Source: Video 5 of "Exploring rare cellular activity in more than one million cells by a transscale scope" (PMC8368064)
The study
The authors build a wide-field fluorescence imaging system (2x lens, 120-megapixel sensor) that images a field over one centimetre wide at near-single-cell resolution, and try it on several cell types.

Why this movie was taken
It applies the system to cAMP signalling in Dictyostelium discoideum (Ax2) starved in buffer at 22 °C. Cells express Flamindo2 (green, dimmer when cAMP rises) fused to mRFP (red, insensitive to cAMP), so low-cAMP cells look yellow and high-cAMP cells look red. Top: full field, about 14.6 x 10.1 mm, scale bar 2 mm. Bottom: computed scatter plot of the same field, showing positions of automatically detected pulsing cells (high red/green ratio) over 8 successive frames, with lines linking earlier "parent" to later "child" pulses inferred from closeness in space and time. Red markers are pulsing cells scored as origins; the meaning of the other marker colours is not stated. Images were taken every 30 s; the clock (h:mm:ss) gives time since starvation, 4:03:30 to 9:00:30.

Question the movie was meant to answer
Where and when do cells pulse, and how are pulses related across the field over time?

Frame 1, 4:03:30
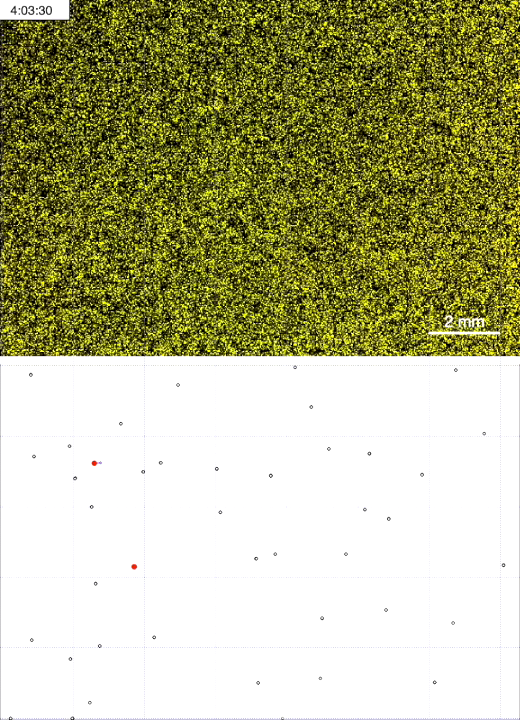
These are *Dictyostelium* amoebae about four hours into starvation, when single cells are preparing to become a multicellular aggregate. In other work, starving cells make the cAMP receptor cAR1, the adenylyl cyclase ACA and secreted phosphodiesterase. Extracellular cAMP binding cAR1 activates ACA; the cell makes a burst of cAMP, releases some to its neighbours, then adapts while phosphodiesterase clears the signal. Once enough cells are excitable, this relay carries waves that guide chemotaxis toward aggregation centres. Flamindo2 dims when cytosolic cAMP rises while the fused mRFP stays constant, so their ratio reports each cell's cAMP independently of how much sensor it carries. The experiment asks which rare cells pulse first, and whether their pulses recruit others.

At present the population is quiet and unaggregated. Cells are spread as a near-even lawn, Flamindo2 remains bright relative to mRFP almost everywhere, and no wavefront crosses the field. The detector marks only a few dozen isolated pulses over about four minutes, among a very large number of cells. Two are scored as origins, and just one has a visible, very short link to a neighbour. Most pulses therefore seem to die out locally, probably because relay is still too weak, although some isolated detections could be noise.

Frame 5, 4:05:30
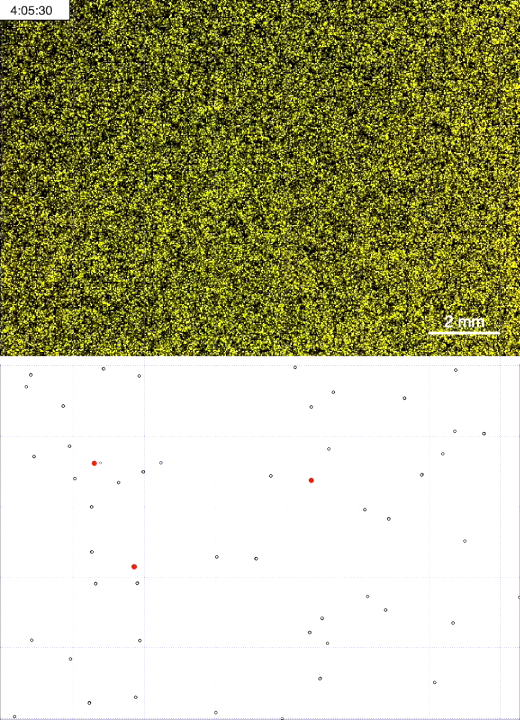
The amoebae are still firing sporadically rather than relaying. Over these two minutes some pulses drop out of the detection window and others appear at new, scattered sites, so the count rises only from roughly 40 to 50, too little to call a trend. A third pulse is now scored as an origin, more than 5 mm from the other two and with no visible child. The first origin's short link has disappeared without extending, which supports the view that a pulse rarely recruits beyond its immediate neighbours. The two earlier origins remain marked, but because the plot pools eight frames, this does not show that those cells fired again.

Across the lawn, Flamindo2 stays bright relative to mRFP, with no expanding zone of high cAMP and no visible aggregation. The scattered timing and positions fit independent, chance firing. Probably each burst is diluted and degraded by phosphodiesterase before enough cAMP binds neighbouring cAR1, or those neighbours are not yet excitable.

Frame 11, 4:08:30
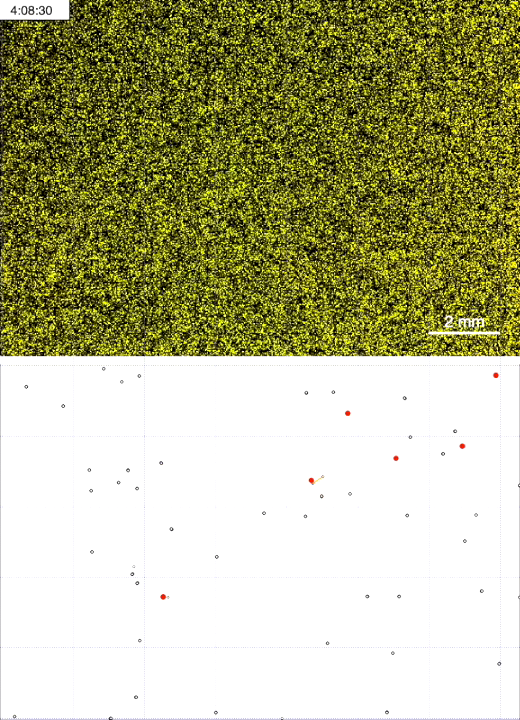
Pulses remain sporadic, and the few new links do not yet show that one cell recruits another. The third origin gains a child almost touching it about a minute and a half after it fires, then a linked pulse about 0.3 mm away at about three minutes, with no further extension over the last minute. cAMP diffusion or one or two relay steps could cover that distance in time, but links are inferred from closeness alone, and a nearly touching child may be the same cell detected again. One earlier origin also leaves a second detection at its own position as it expires, and another gains only a very close child.

Scored origins rise from three to six, although total detections stay near 50. Four of them appear within the final minute, roughly 2 mm apart in the same quarter of the field. Diffusing cAMP could not connect sites that far apart so quickly, so these cells probably fired independently. Why they cluster is unclear; local excitability or chance would both fit. Flamindo2 still shows no wave, and the lawn remains unaggregated.

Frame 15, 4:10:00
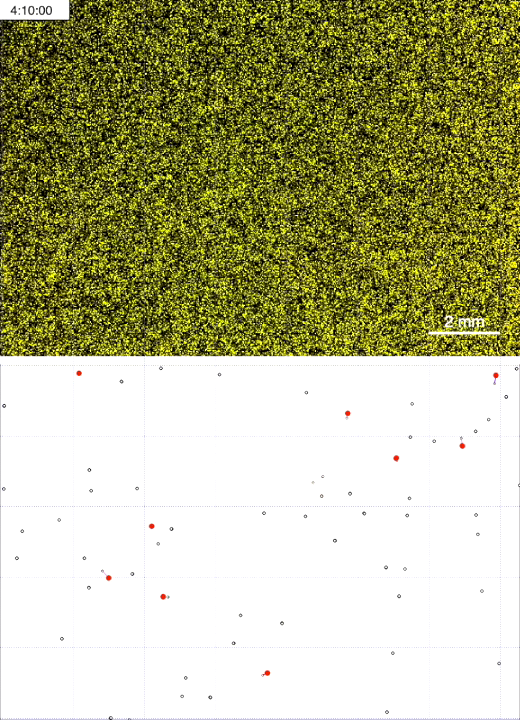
Firing stays sporadic, and although more pulses now carry a linked neighbour, this does not yet mean relay is growing. At least three of the four origins that had just appeared, all childless, gain a child about 0.1 to 0.2 mm away within one to two minutes, as do two of the four newly marked origins. cAMP diffusing from the first cell could cover that distance in time to trigger a neighbour whose cAR1–ACA relay is already excitable. But the origins marked in the first minutes have all gained a child too, some almost on top of them. A pulse is therefore apparently scored as an origin because a linked pulse follows it, so a childless origin is simply a recent one and children appearing beside it are expected.

Origins rise from six to nine, and detections from about 50 to over 60. The new origins lie millimetres apart in other regions, which weakens the idea of a single excitable patch. The 0.3 mm chain is fading without extending. Some pairs may still be coincidence or one cell redetected; Flamindo2 shows no wave.

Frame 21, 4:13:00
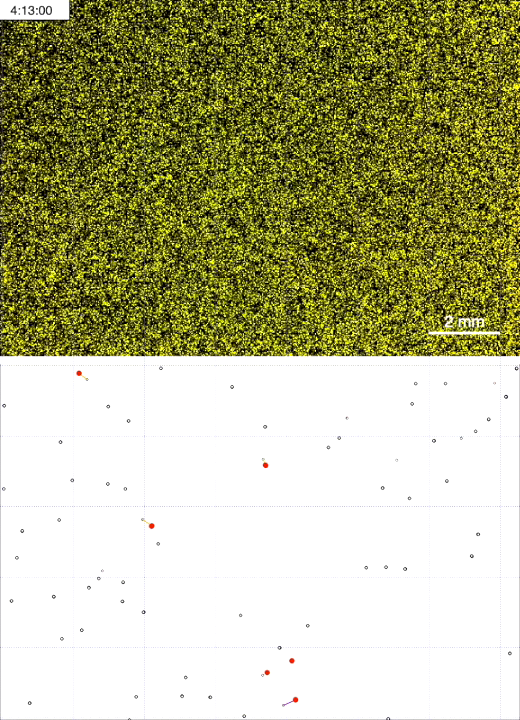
Pulses keep appearing and dying out singly or in pairs, with no site growing into a lasting pacemaker. Two origins that had no visible child at 4:10:00 now have one about 0.3 mm away. One of the three new origins gains a child nearly 0.4 mm away about a minute and a half after it appears, slightly farther than the links seen so far. Diffusing cAMP could cover that distance in time, though dilute. Coincidence would explain it just as well: about 65 pulses share a field of nearly 150 mm², so by chance alone roughly one in five would have another within 0.4 mm in the same window, and fewer than that are scored as origins.

Scored origins reach about eleven near 4:11, then fall to six as the right-hand group leaves the detection window without any chain extending outward; total detections hold at roughly 60 to 70. Three origins now lie within about 1 mm of each other near the lower edge. Their spacing and timing would allow relay between them, but no linked pulses bridge the gaps, so independent firing fits as well. Flamindo2 shows no wave across the still even lawn.

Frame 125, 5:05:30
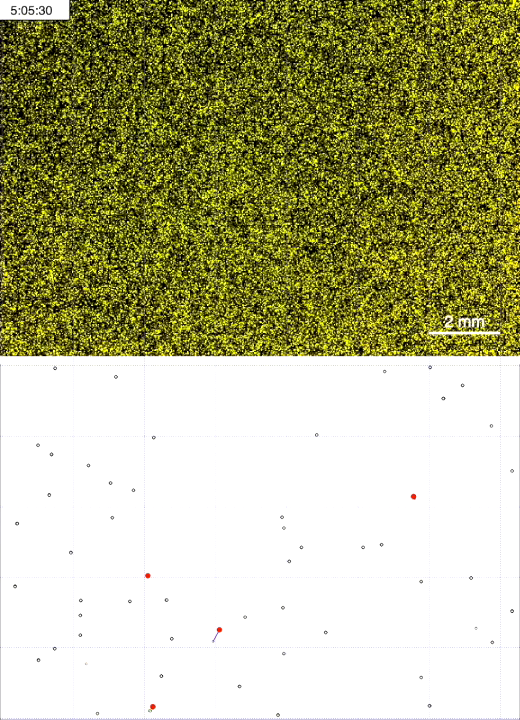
The amoebae remain in sporadic firing: nearly an hour further into starvation, relay has not crossed the threshold for a self-sustaining wave. The detector shows roughly 55 pulses in its four-minute window, no more than at 4:13, and four scored origins instead of six. Two of these have no visible child, and the other two have links of about 0.15 and 0.35 mm. Over the hour so far, pulses follow one another within about 0.1 mm far more often than random timing would give, which fits one cell detected again or an immediate neighbour recruited. Between about 0.1 and 0.4 mm there is no clear excess, so most longer links could be coincidence, including a chain that reached about 0.6 mm around 4:56 and then faded.

Most origins over the last ten or so minutes sit at changing sites; one site is scored twice, about eight minutes apart, but is not active now, so no lasting pacemaker is evident. Neighbours must probably first build up more cAR1 and ACA, which in other work accumulate gradually during starvation. This movie does not report those proteins, so excitability could be rising unseen. Flamindo2 shows no wavefront, and the cells have not begun to aggregate.

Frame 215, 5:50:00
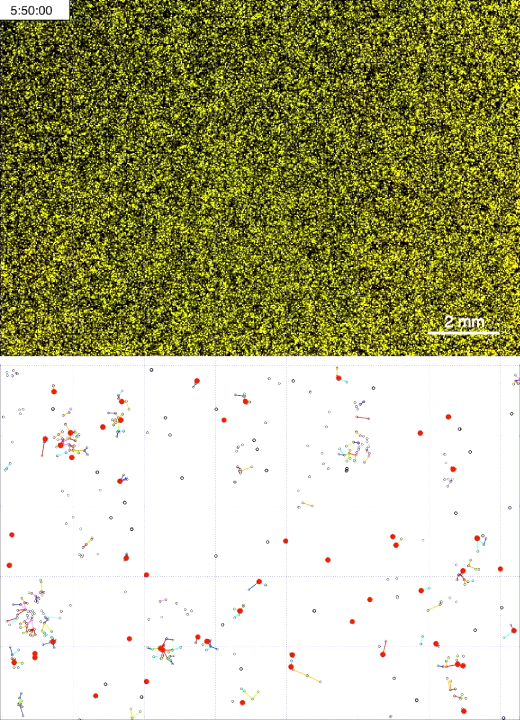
The amoebae have crossed from isolated firing to collective relay: one pulse can now recruit dozens of neighbours. In the four-minute window, detections rise from about 55 to roughly 300 and scored origins from four to about 50, spread across the field. The change starts in recruitment rather than in firing: by about 5:25 some 20 pulses are scored as having started others, while unlinked pulses stay near 40 to 45; unlinked pulses rise only later and more modestly. Near the left edge, an origin with almost no children at about 5:45 becomes a branching cluster by 5:49. By 5:50 that origin has left the window while pulses persist around it, out to about 0.8 mm. This outward order fits cAMP relay better than independent firing and suggests a spread of roughly 0.15 mm per minute.

Relay is still not self-sustaining. A neighbouring cluster that grew from about 5:43 has since broken up and faded, while newer ones grow elsewhere. Probably cAR1 and ACA have accumulated enough for short-range relay, supporting the earlier idea of rising excitability, but phosphodiesterase and less responsive cells still stop the spread. Flamindo2 shows no clear field-wide wave, and the lawn remains unaggregated.

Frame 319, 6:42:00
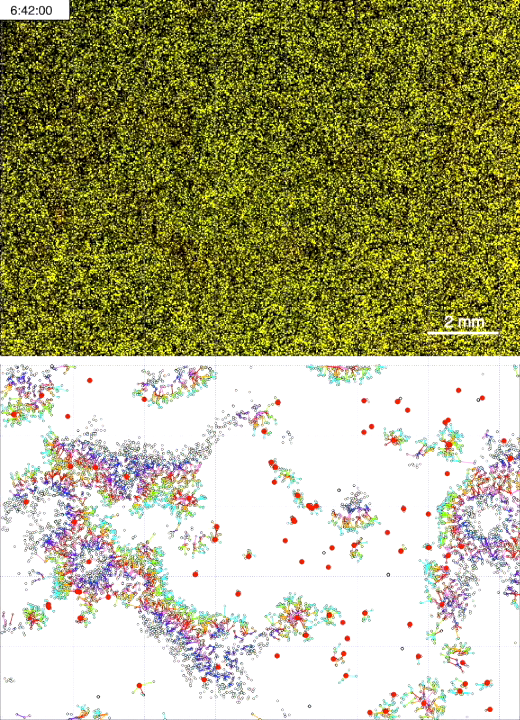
The amoebae have passed the threshold where relay sustains itself: cAMP now travels as waves over millimetres instead of dying within one. The window holds several thousand pulses and roughly 80 origins, against several hundred and about 50 at 5:50. On the left, a tight knot of firing cells at about 6:36 became an expanding ring, spreading at roughly 0.3 mm per minute, about twice the earlier estimate. By 6:42 it has merged with fronts above and below.

Few new pulses appear behind these fronts. That fits adapted cells passing through a refractory period while phosphodiesterase clears cAMP, and would explain why waves move outward and do not cross after meeting. The centre, swept by waves around 6:32–6:36, now shows mostly isolated origins with few children, probably because neighbours are still recovering.

Flamindo2 now shows faint dim patches roughly matching the pulsing regions. The lawn remains even, so signalling has become collective before any visible aggregation.

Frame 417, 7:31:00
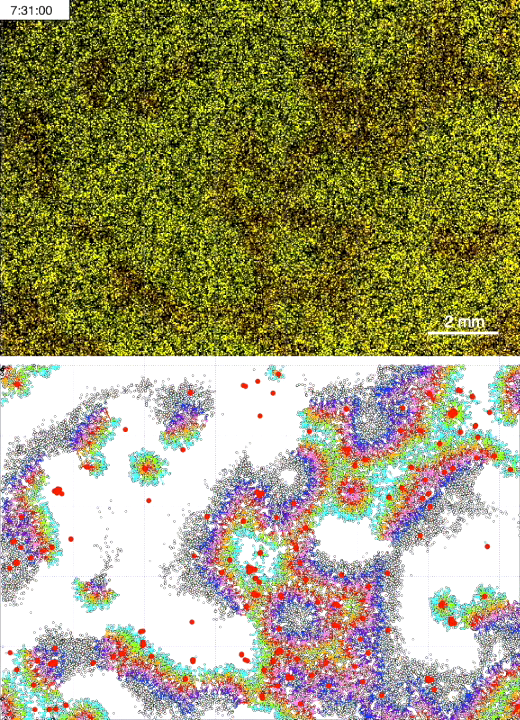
The amoebae have moved from irregular waves to a repeating rhythm, with relay sweeping nearly the whole population about every ten minutes, down from eleven or twelve around 6:50. Two kinds of source keep this time. A small site in the upper left launches closed rings at about 7:10, 7:20 and 7:30, falling silent once each wave has passed, which fits a pacemaker. Elsewhere fronts have open ends. Near the right edge a front's lower end hooks round, and each next pulse starts beside it, near 7:12, 7:22 and again now. Such ends hold nearly fixed places over the last two cycles and look like forming spirals. The pause between waves probably reflects receptor adaptation and its recovery as phosphodiesterase clears cAMP.

Fronts still spread at only about 0.2–0.3 mm per minute, but the pulsing bands are far denser than at 6:42 and match clear zones of dim Flamindo2. More cells therefore answer each wave. Fronts merge, and one in the centre is now closing inward, fitting mutual extinction against refractory cells. Many scored origins lie just ahead of fronts, so some may be relayed pulses the linking missed. The lawn shows no clear streams or mounds yet.

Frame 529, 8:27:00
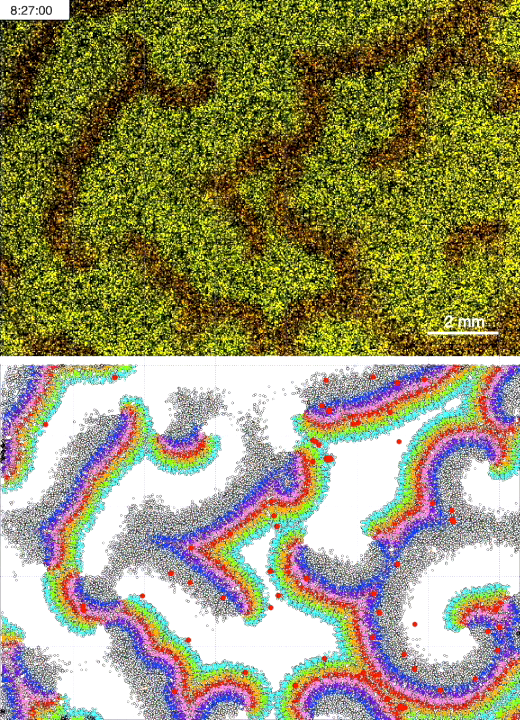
Rotating spiral waves now dominate the amoebae's rhythm. Near the right edge, the free end of a front curls around a small territory and returns to nearly the same place after about nine minutes. Other open ends curl too, some sixteen of them across the field, and the pattern repeats with each turn. Most turn where open ends already lay at 7:31, so the spirals grew out of that pattern rather than appearing anew. The upper-left ring source still fired at about 7:40, but by 7:53 it no longer makes a separate ring and fronts with open ends sweep its territory. Its ten-minute cycle was probably outpaced by re-entry, which excites cells as soon as they recover. How the fronts first broke is not clear; refractory cells are a likely cause.

Fronts still advance at roughly 0.3 mm per minute, but Flamindo2 is now dim in continuous, sharp bands about 0.7 mm wide, suggesting about two minutes of high cAMP per cell. Near-silent zones separate them, so cells fire in step. Scored origins are fewer and often gather where fronts converge, so many may be unlinked relay. The lawn still shows no streams.

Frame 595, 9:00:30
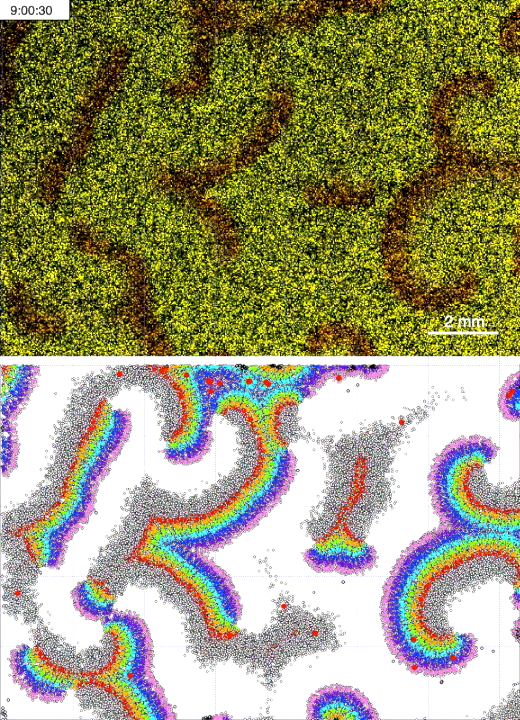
The amoebae have settled into a stable, self-sustaining rhythm in which spiral ends, not rare starter cells, set the timing. Three turns after 8:27, at about 8:54–8:55, the fronts return almost unchanged, so the period stays near nine minutes and the spiral centres have barely moved. Probably each front's curled end keeps re-exciting cells as soon as their receptors recover.

In the last cycle, fronts from the centre and right approach, enclose a pocket of resting cells around 8:56 and extinguish there by about 9:00, because the cells behind each are refractory. A free end survives at the pocket's lower edge and is now broadening into recovered territory, showing how collisions leave ends that seed the next turn.

Fronts still travel at 0.3–0.35 mm per minute. Scored origins fall from about 60 to about 20, fitting near-complete relay. In other work such waves guide cells into streams, but this lawn ends without visible aggregation.

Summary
Starving *Dictyostelium* amoebae relay cAMP: in other work, a cell that senses extracellular cAMP through cAR1 activates ACA, releases its own cAMP, then adapts while phosphodiesterase clears the signal [PMC10865387]. From 4:03 to 5:05 cells fired sporadically, with roughly 40 to 70 pulses per four-minute window; most links longer than about 0.1 mm could be coincidence. By 5:50 single pulses could be followed by dozens nearby, though clusters still died out. By 6:42 relay sustained waves over millimetres, and by 7:31 dense fronts swept most of the field about every ten minutes, from a repeating ring source and from open, curling front ends. The ring source was lost by about 7:53; by 8:27 spirals dominated, and they held a period near nine minutes to 9:00:30. Silent zones behind fronts, and fronts that vanished on meeting, fit refractory cells. Rising cAR1 and ACA probably drove the transition, but the movie does not report them. Flamindo2 dimmed in bands that matched the detected fronts. The lawn showed no visible aggregation; the paper's longer movie of this field shows streams only by about 12:40.

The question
Partly answered. Where and when cells pulse is clear at population scale: scattered, rare pulses at 4:03:30–5:05:30, growing clusters at 5:50:00, merging waves at 6:42:00 and 7:31:00, and spirals at 8:27:00 and 9:00:30. How pulses are related is clear for late waves, whose ordered fronts also appear in Flamindo2. Before about 5:05, pulses 0.1 to 0.4 mm apart follow one another hardly more often than random timing predicts, so those parent–child links are weak evidence of relay; an excess at 0.1–0.2 mm appears between 5:05 and 5:25, and out to about half a millimetre by 5:50. Origins are labelled with hindsight: nearly every one gains a child, so the label itself does not show recruitment. Some origins near fronts may be missed relays, so the movie does not prove that particular early cells started the later waves.

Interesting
1. Spirals and rings coexist before one wins. Open front ends already hold nearly fixed places from about 7:13, most of which later carry spirals, while the upper-left ring source fires about every ten minutes until about 7:40. Re-entry near nine minutes may simply arrive first. I am confident of the order, less of the cause. Resetting the field with a uniform cAMP pulse, or silencing the ring site, would test this.

2. The rhythm tightens in steps: roughly fourteen minutes around 6:20, eleven or twelve near 6:50, ten near 7:15 and nine from about 8:00. In other work, cells relay better as waves become more frequent, which speeds circulation further [PMC10027319]. Faster recovery could do the same here; confidence in the trend is high, in the cause low. Altering phosphodiesterase activity would help separate these.

3. Recruitment rises before firing does. Between 5:05 and 5:25 scored origins climb from about five to about twenty while unlinked pulses stay near 40 to 45; both rise later. This suggests growing excitability more than extra spontaneous firing at first; confidence is moderate, because closeness alone defines a link. Graded cAMP puffs at successive times, with ACA and cAR1 reporters, would test it.

